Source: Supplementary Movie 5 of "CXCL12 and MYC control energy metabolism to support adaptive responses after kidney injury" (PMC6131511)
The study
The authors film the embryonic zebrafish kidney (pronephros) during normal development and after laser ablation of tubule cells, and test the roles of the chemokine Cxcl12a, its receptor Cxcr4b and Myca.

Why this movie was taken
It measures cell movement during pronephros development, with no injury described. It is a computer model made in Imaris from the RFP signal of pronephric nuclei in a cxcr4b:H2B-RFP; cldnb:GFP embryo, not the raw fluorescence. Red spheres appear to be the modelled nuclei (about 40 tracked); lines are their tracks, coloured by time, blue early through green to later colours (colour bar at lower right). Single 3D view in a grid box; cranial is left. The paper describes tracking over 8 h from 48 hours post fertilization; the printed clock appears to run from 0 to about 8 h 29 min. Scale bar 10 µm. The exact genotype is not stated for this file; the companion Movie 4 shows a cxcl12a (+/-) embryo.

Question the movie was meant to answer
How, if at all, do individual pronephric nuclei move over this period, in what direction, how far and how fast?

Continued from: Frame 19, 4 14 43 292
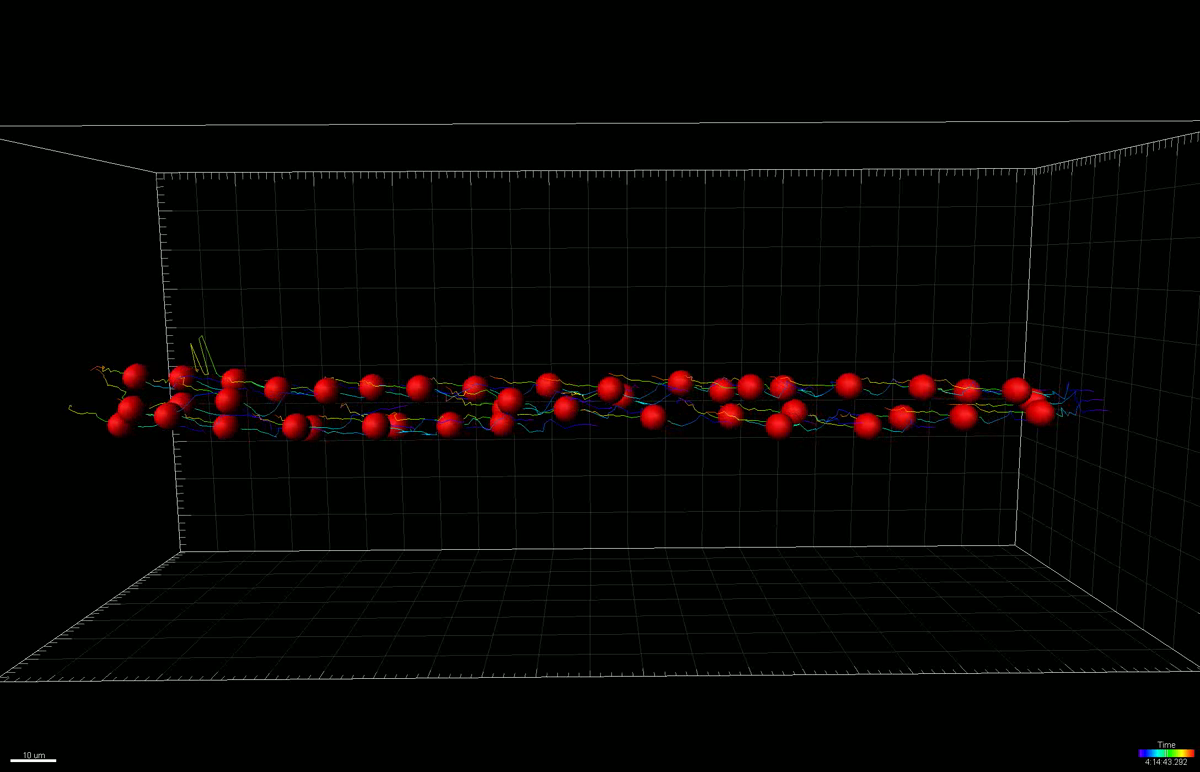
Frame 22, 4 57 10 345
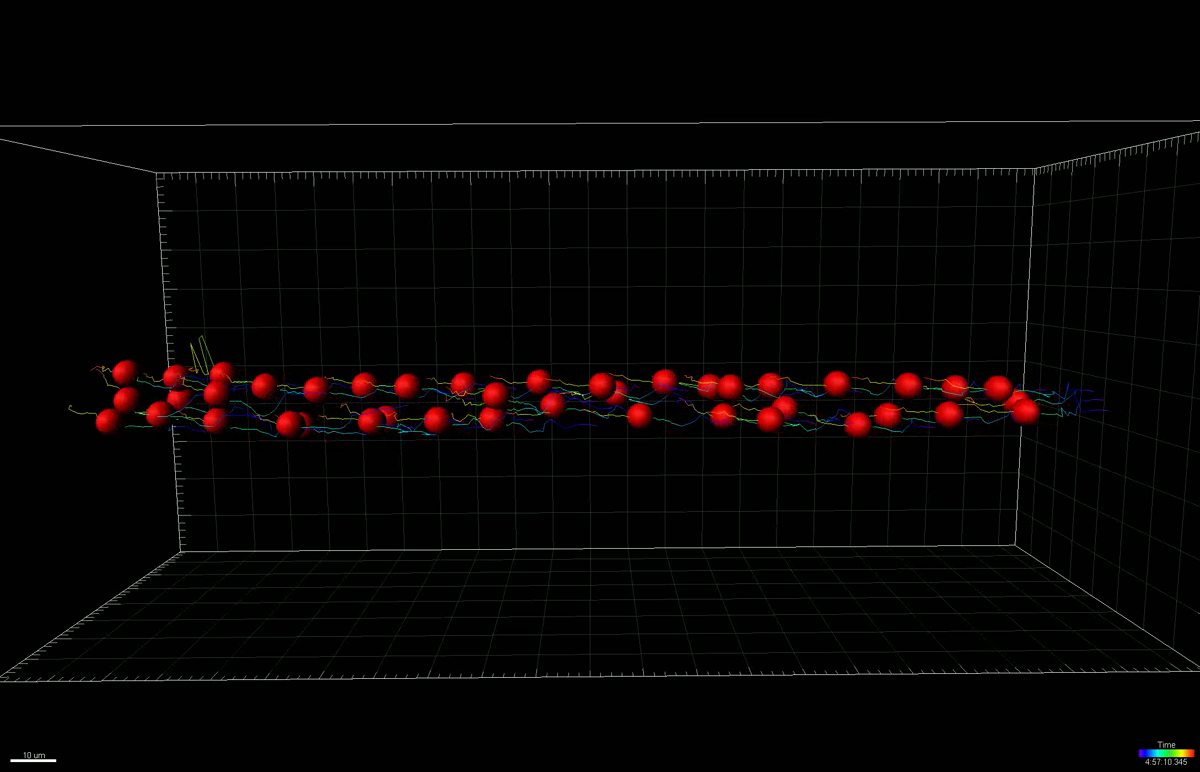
The tubule epithelium keeps migrating cranially at about 4 µm per hour, and its caudal cells are now clearly the faster ones. Over these 42 minutes nuclei in the caudal half gain about 3 µm, several at the caudal end up to 4 µm, while those in the cranial half gain about 2 µm. The stretch therefore shortens by 1–2 µm, recovering part of the length it gained earlier. The surrounding tissue advances about 1.2 µm equally at both ends, so the difference belongs to the tubule: net of drift, caudal cells are moving roughly twice as fast as cranial ones. Two intervals of strong caudal advance further weaken simple towing from the front. Caudal cells probably crawl themselves, while cranial cells may be slowing against resistance or crowding ahead.

Individual behaviour persists. One caudal-half nucleus gains about 4 µm, mostly in the last two-thirds, and closes on the one ahead, whereas one foremost nucleus hardly advances. Cell order still holds, so junctions probably absorb these differences.

The nuclei also shift sideways by about half a micrometre, much the same at both ends, so there is no sign here of bending that would explain the speed difference.

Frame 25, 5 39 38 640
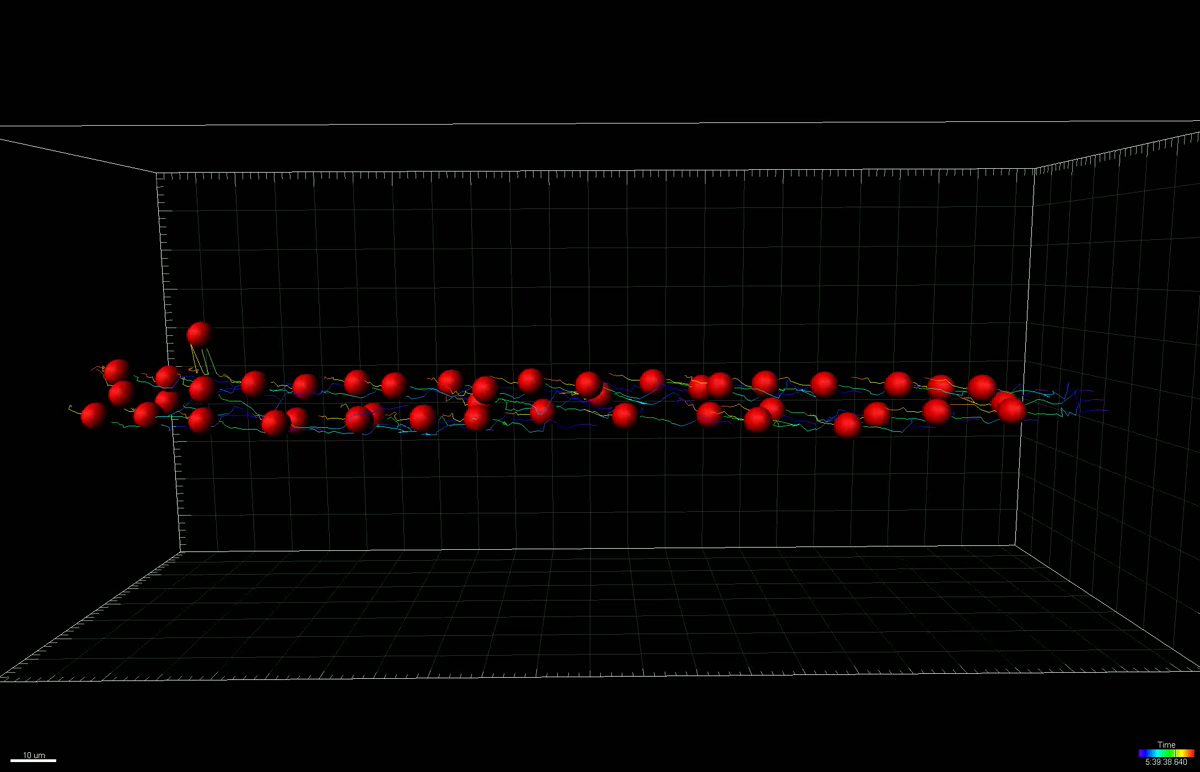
The tubule epithelium keeps migrating cranially at just under 4 µm per hour, and the caudal cells' speed advantage has almost gone. Over these 42 minutes both halves gain about 2.5–3 µm, so length changes little. Changes in which end leads suggest that cells along the whole stretch crawl, with junctions keeping their advances matched over time. Typical nuclei have now travelled about 24 µm, of which some 10 µm is shared with the surrounding tissue.

In the cranial half, one file gains about 3 µm and the other nearer 2 µm. This may mean opposite walls slide past each other, though slight bending or rotation could do the same. One nucleus in the faster file pauses, even slipping back slightly, then covers about 3 µm in 14 minutes, a stop-and-go step.

One cranial nucleus leaps about 10 µm, mostly sideways out of the tubule, in the last third. Its straight zigzag track returns to the file, and in the raw companion movie another labelled nucleus lies where it lands, next to a second, fainter tubule. This is therefore a linking error to that nucleus rather than extrusion.

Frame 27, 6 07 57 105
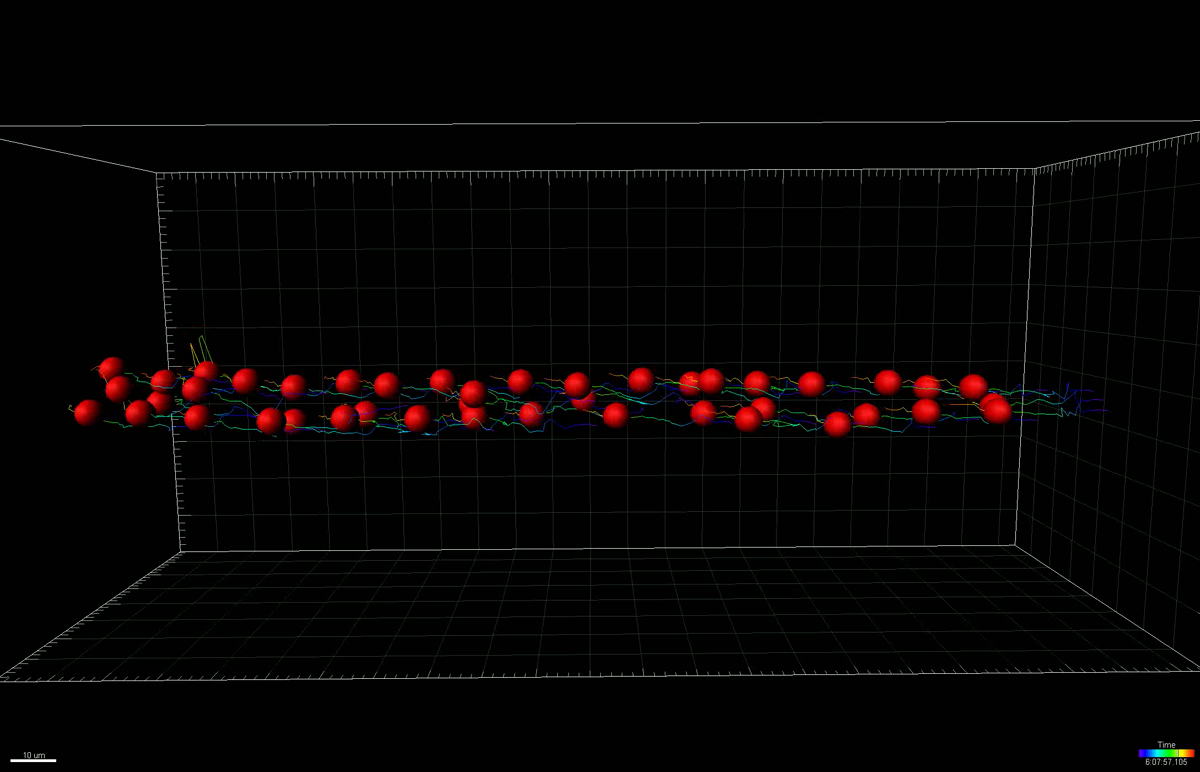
The tubule epithelium keeps migrating cranially at about 4–4.5 µm per hour, and the caudal cells are leading again. In 28 minutes nuclei in the caudal half gain typically 2–2.5 µm, while those in the cranial half gain about 1.8 µm and the foremost group only 1–1.5 µm. The surrounding tissue now shifts only about 0.5 µm, so the tubule's own pace is high, some 3.5 µm per hour. The stretch shortens by about 1 µm. Caudal cells take most of their step in the second half, so they are probably crawling in pulses, with cells ahead meeting resistance or crowding. The surrounding tissue does not show the caudal lead, so trunk movement does not explain it.

Within the cranial half of one file, a nucleus gains over 3 µm and closes on the one ahead, which moves less than 1 µm. That local mismatch is hard to attribute to drift or bending.

The displaced nucleus returns about 8 µm to the file in a single 14-minute step, far faster than any neighbour. This strengthens the linking-error reading and argues against extrusion.

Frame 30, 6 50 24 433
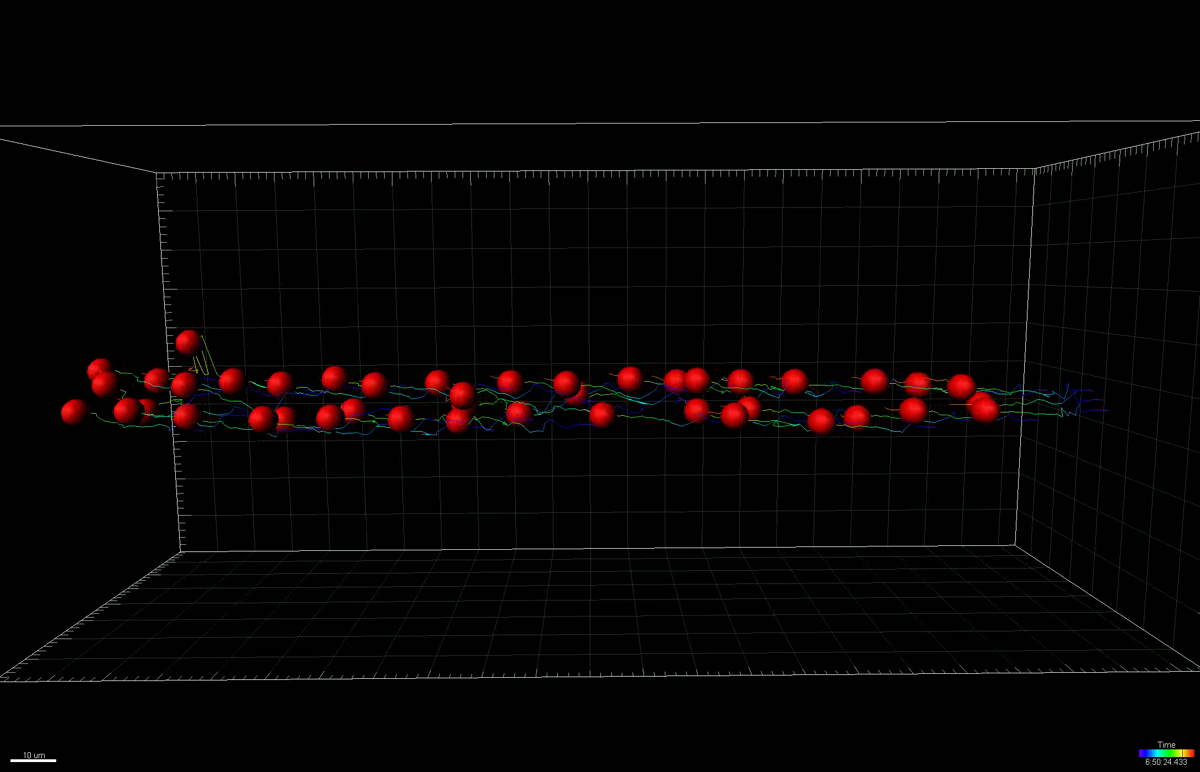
The tubule epithelium keeps migrating cranially at nearly 4 µm per hour, and its speed has become more even along its length. Over these 42 minutes nuclei in the cranial half gain about 2.6 µm and those in the caudal half about 2.9 µm, advancing throughout the interval. The foremost nuclei resume a near-average pace, which argues against any lasting block ahead of them. Typical nuclei have now travelled about 25–30 µm.

Local pauses persist. One mid-tubule nucleus gains only about 1 µm, nearly all in the first third, so the one behind closes in while the one ahead draws away. Elsewhere a nucleus advances over 2 µm, stalls, then moves again. Such stop-and-go steps suggest that each cell grips and crawls on its own schedule, while junctions preserve the order.

The cranial nucleus that left the file earlier leaps out again, about 7 µm in the last 14 minutes, to nearly the same side position. This repetition suggests the tracker alternates between a tubule nucleus and another labelled nucleus nearby.

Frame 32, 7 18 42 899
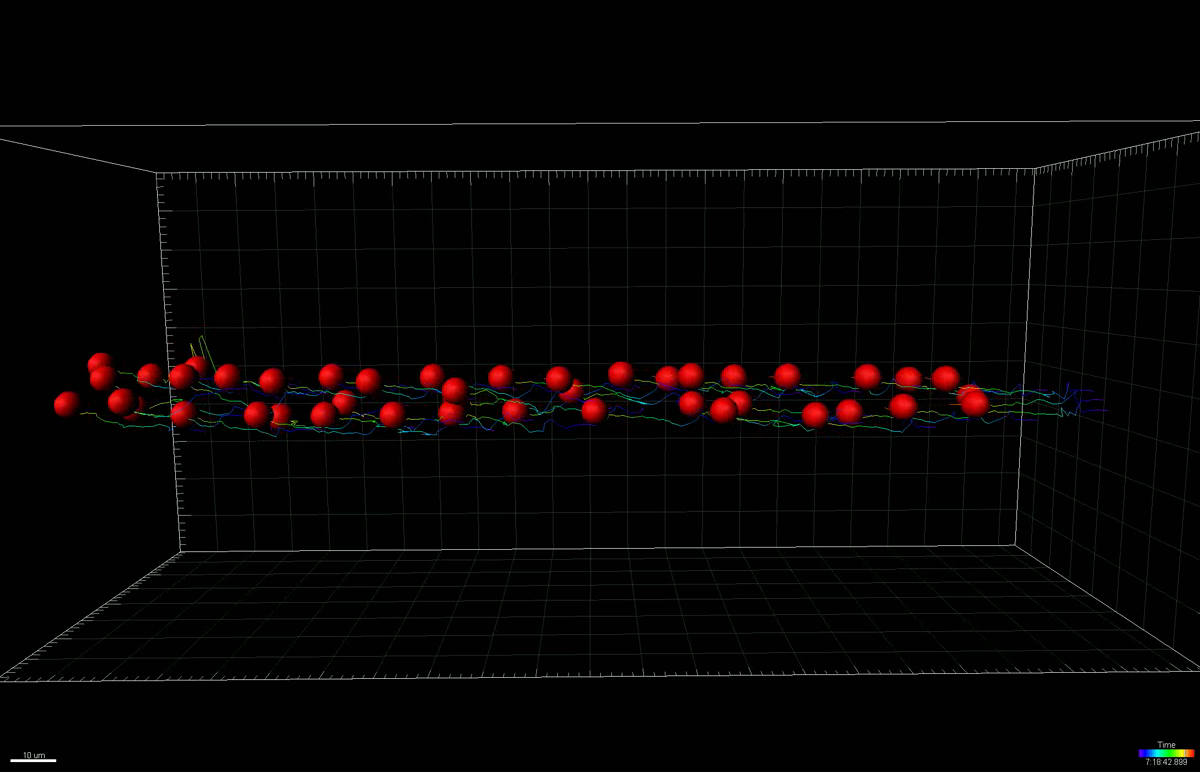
The tubule epithelium keeps migrating cranially, at about 3.5 µm per hour as seen. In 28 minutes nuclei in the caudal half gain about 1.8 µm and those in the cranial half about 1.3 µm, so the stretch shortens slightly. The surrounding tissue shifts cranially by only about 0.3 µm, less than in any earlier interval of this length, so the apparent slowing is mostly a loss of drift: the tubule still gains nearly 3 µm per hour on its surroundings. Many caudal nuclei make slightly more of their advance in the first half.

The two foremost nuclei on one wall hardly advance, while the leading nucleus on the other gains about 1.5 µm, all of it early. In the raw companion movie that leader has reached the cranial edge of the imaged volume and is being cut off by it, so its stop is not a halt by the cell. Its two counterparts may be pausing or meeting a local obstacle. At the caudal end, one nucleus gains over 3 µm through both halves and closes on its neighbour, which probably reflects active crawling rather than towing.

Nearly all nuclei also shift about 1 µm sideways, and the surrounding tissue about 0.6 µm, so just over half of this is shared drift. The stray cranial nucleus returns about 6 µm to the file within 14 minutes and stays there, again fitting a tracking error rather than extrusion.

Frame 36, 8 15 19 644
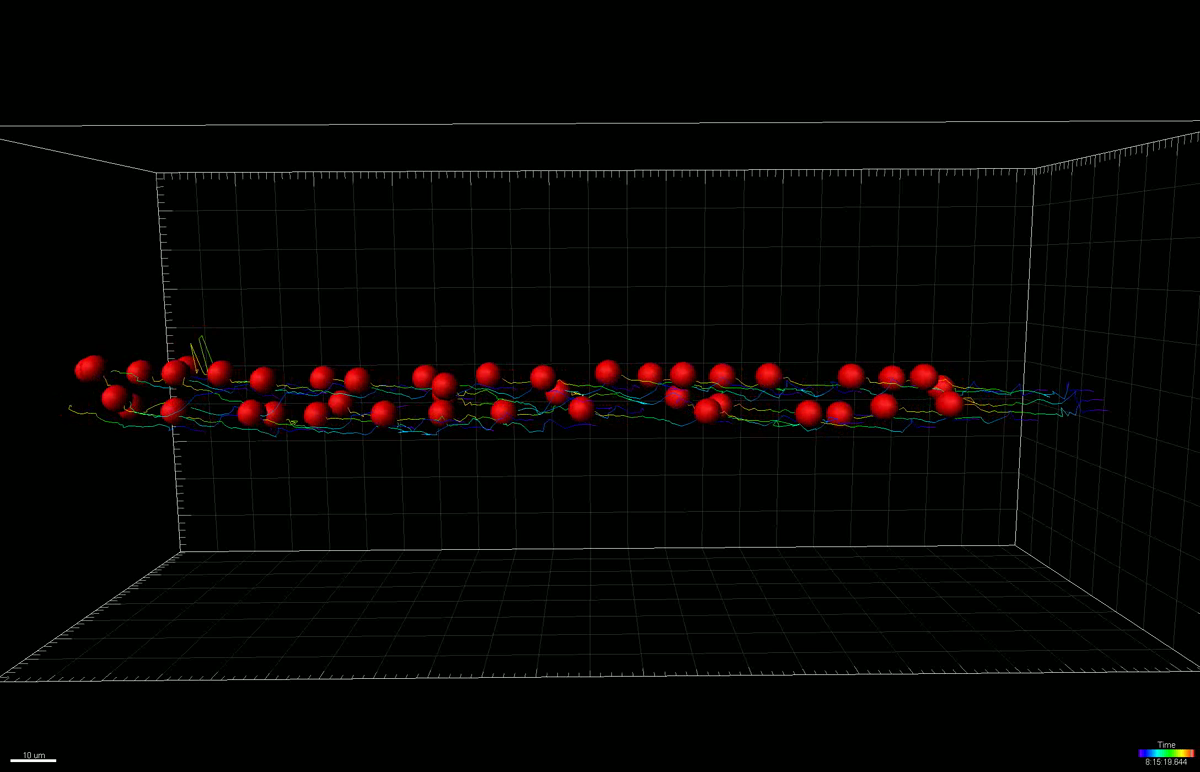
The tubule epithelium is still migrating cranially, but it has slowed to nearly 3 µm per hour, and its caudal cells lead more strongly. Over these 57 minutes nuclei in the cranial half gain about 2 µm and those in the caudal half about 3.4 µm. The caudal end gains some 4–5 µm, mostly in the first half, so the stretch shortens by roughly 2–3 µm. The surrounding tissue shifts about 1 µm, with little difference between its ends, so the tubule's own pace is down to some 1.5–2 µm per hour and the caudal lead is its own. Caudal cells are probably crowding into slower ones ahead.

The two foremost nuclei on one wall, nearly stalled before, now gain about 2–3 µm, mainly in the second half, so a pause fits better than a lasting obstacle. The leader on the other wall stands still, then disappears. In the raw companion movie its nucleus narrows against the cranial edge of the imaged volume and vanishes there, so the cell has travelled out of view; it neither stopped nor died.

Spacing remains local: one caudal nucleus gains about 4 µm and closes on its neighbour, while another pair separates. Typical nuclei have now travelled about 33 µm. Of this, 13–14 µm is shared with the surrounding tissue, leaving roughly 20 µm of migration, and the membranes have moved as far as the nuclei.

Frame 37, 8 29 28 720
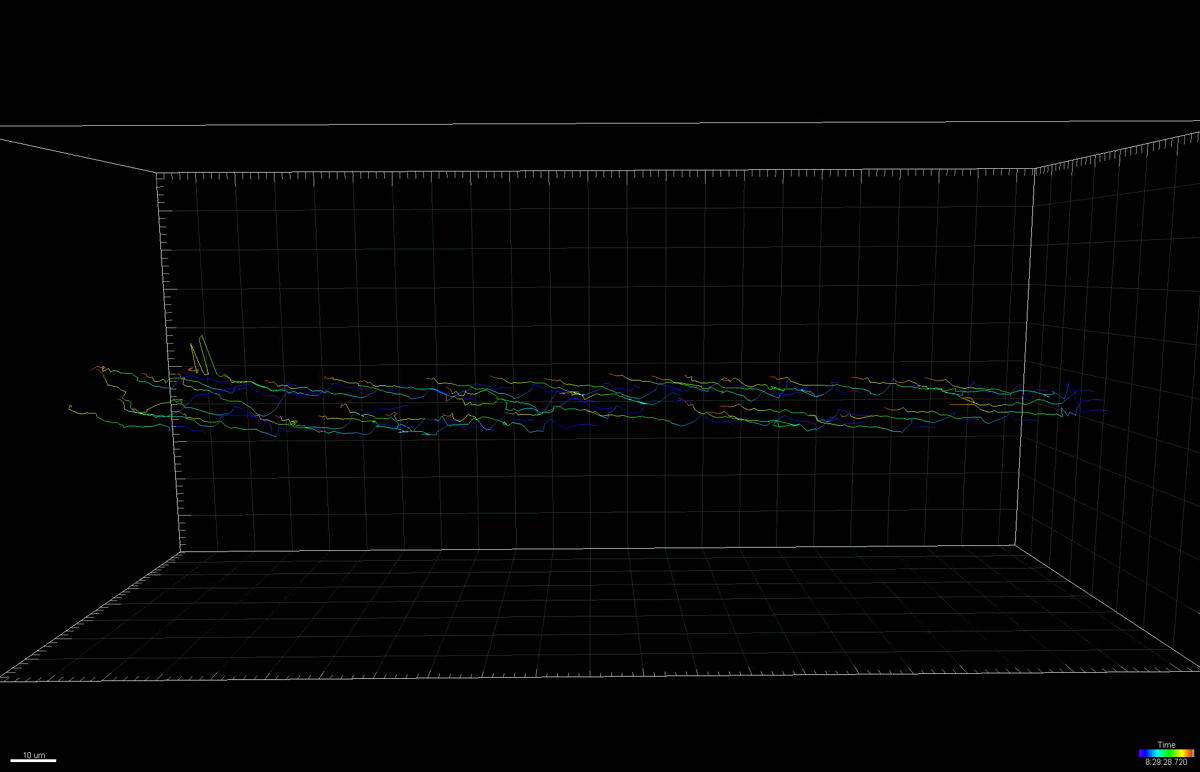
The interval adds no new migration data. Every modelled nucleus vanishes at once, while the tracks stay and end where the nuclei stood 14 minutes ago. In the raw companion movie the nuclei are still present and alive in the tubule wall, so the tracking has simply ended.

The exposed tracks summarise the behaviour: along both walls, the tubule nuclei travel cranially, with latest segments generally at the cranial ends and no clear net reversal. Typical advances of about 33 µm average some 4 µm per hour. Many nuclei end where cells ahead of them had been earlier, as expected if the connected epithelium moves forward as a train. Unequal, stop-and-go paths suggest individual crawling within it, while sideways bends shared by many tracks record embryo drift together with shifts of the tube itself.

Nuclei of the surrounding tissue moved about 13–14 µm the same way, so roughly 40% of the tracks' length is shared movement. The remaining 20 µm, about 2.4 µm per hour, is collective cranial migration relative to the trunk, carried out by whole cells. The movie does not test whether Cxcl12a–Cxcr4b signalling drives it.

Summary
The pronephric tubule is a one-cell-thick epithelium that carries filtrate caudally. Other work shows that its joined cells migrate collectively toward the glomerulus, against that flow (PMC3399848). Here the modelled nuclei of cxcr4b-expressing cells, in two files along opposite walls, moved cranially along about 200 µm of tubule. They coincide with nuclei in the raw companion Movie 4, so this is probably its cxcl12a (+/-) embryo. They started at 4–5 µm per hour, reached about 6 between 0 h 28 and 1 h 11, held near 4 from about 1 h 40 to 6 h 50, and slowed to nearly 3 by 8 h 15. These rates include drift: nuclei in the surrounding tissue also moved cranially, by about 2 µm per hour in the first half and about 1.3 in the second.

Cranial cells led early, clearly until 1 h 39, and the stretch lengthened by about 5 µm. The two ends then kept nearly equal pace until about 4 h 15, after which caudal cells led, most strongly at the end, and the stretch shortened by about 8 µm. Neighbours advanced unevenly while keeping their order. This fits cells crawling individually while junctions keep them together, although the model shows neither junctions nor protrusions. At 8 h 29 the nuclei vanish because tracking ends.

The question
The nuclei do move, nearly all cranially along the tubule, with only brief pauses and slips back. Typical nuclei travel about 33 µm in 8 h (range 28–38), averaging 4 µm per hour. The raw movie separates migration from drift: the surrounding tissue moves 13–14 µm the same way, so about 20 µm, or 2.4 µm per hour, is migration relative to the trunk. The tubule's membranes move as far as the nuclei, so whole cells migrate.

The movie answers direction clearly, and distance and speed approximately, because perspective and the depth of the reference nuclei limit measurement to a few micrometres. It tests neither Cxcl12a–Cxcr4b nor Myca.

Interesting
First, the leading end changes once: cranial cells pull ahead early, and caudal cells catch up and overtake late. The surrounding tissue shares perhaps a third of the early gradient and none of the late one, so the late lead belongs to the tubule. Cranial cells pulling first, then caudal cells crawling into the slack, would fit, but this cause is a guess. Sever the tubule and compare the speeds of the two pieces.

Second, neighbouring nuclei stop and start independently and change spacing without losing order, and the two files sometimes differ in speed. Cells may grip and release on their own schedules. I am confident of the uneven motion and that whole cells move overall, less so that each small pause is a whole-cell pause. Image cldnb:GFP membranes with mosaic actin-labelled basal protrusions at short intervals.

Third, the apparent speed roughly halves from its early peak, but part of that fall is the drift fading. Relative to the trunk the tubule peaks near 4 µm per hour at 0 h 28 to 0 h 57 and then fluctuates between about 1.5 and 3.5 without a steady decline. The drift itself could be trunk growth, straightening or settling of the mounted embryo. Subtract somite positions in every embryo before comparing genotypes.

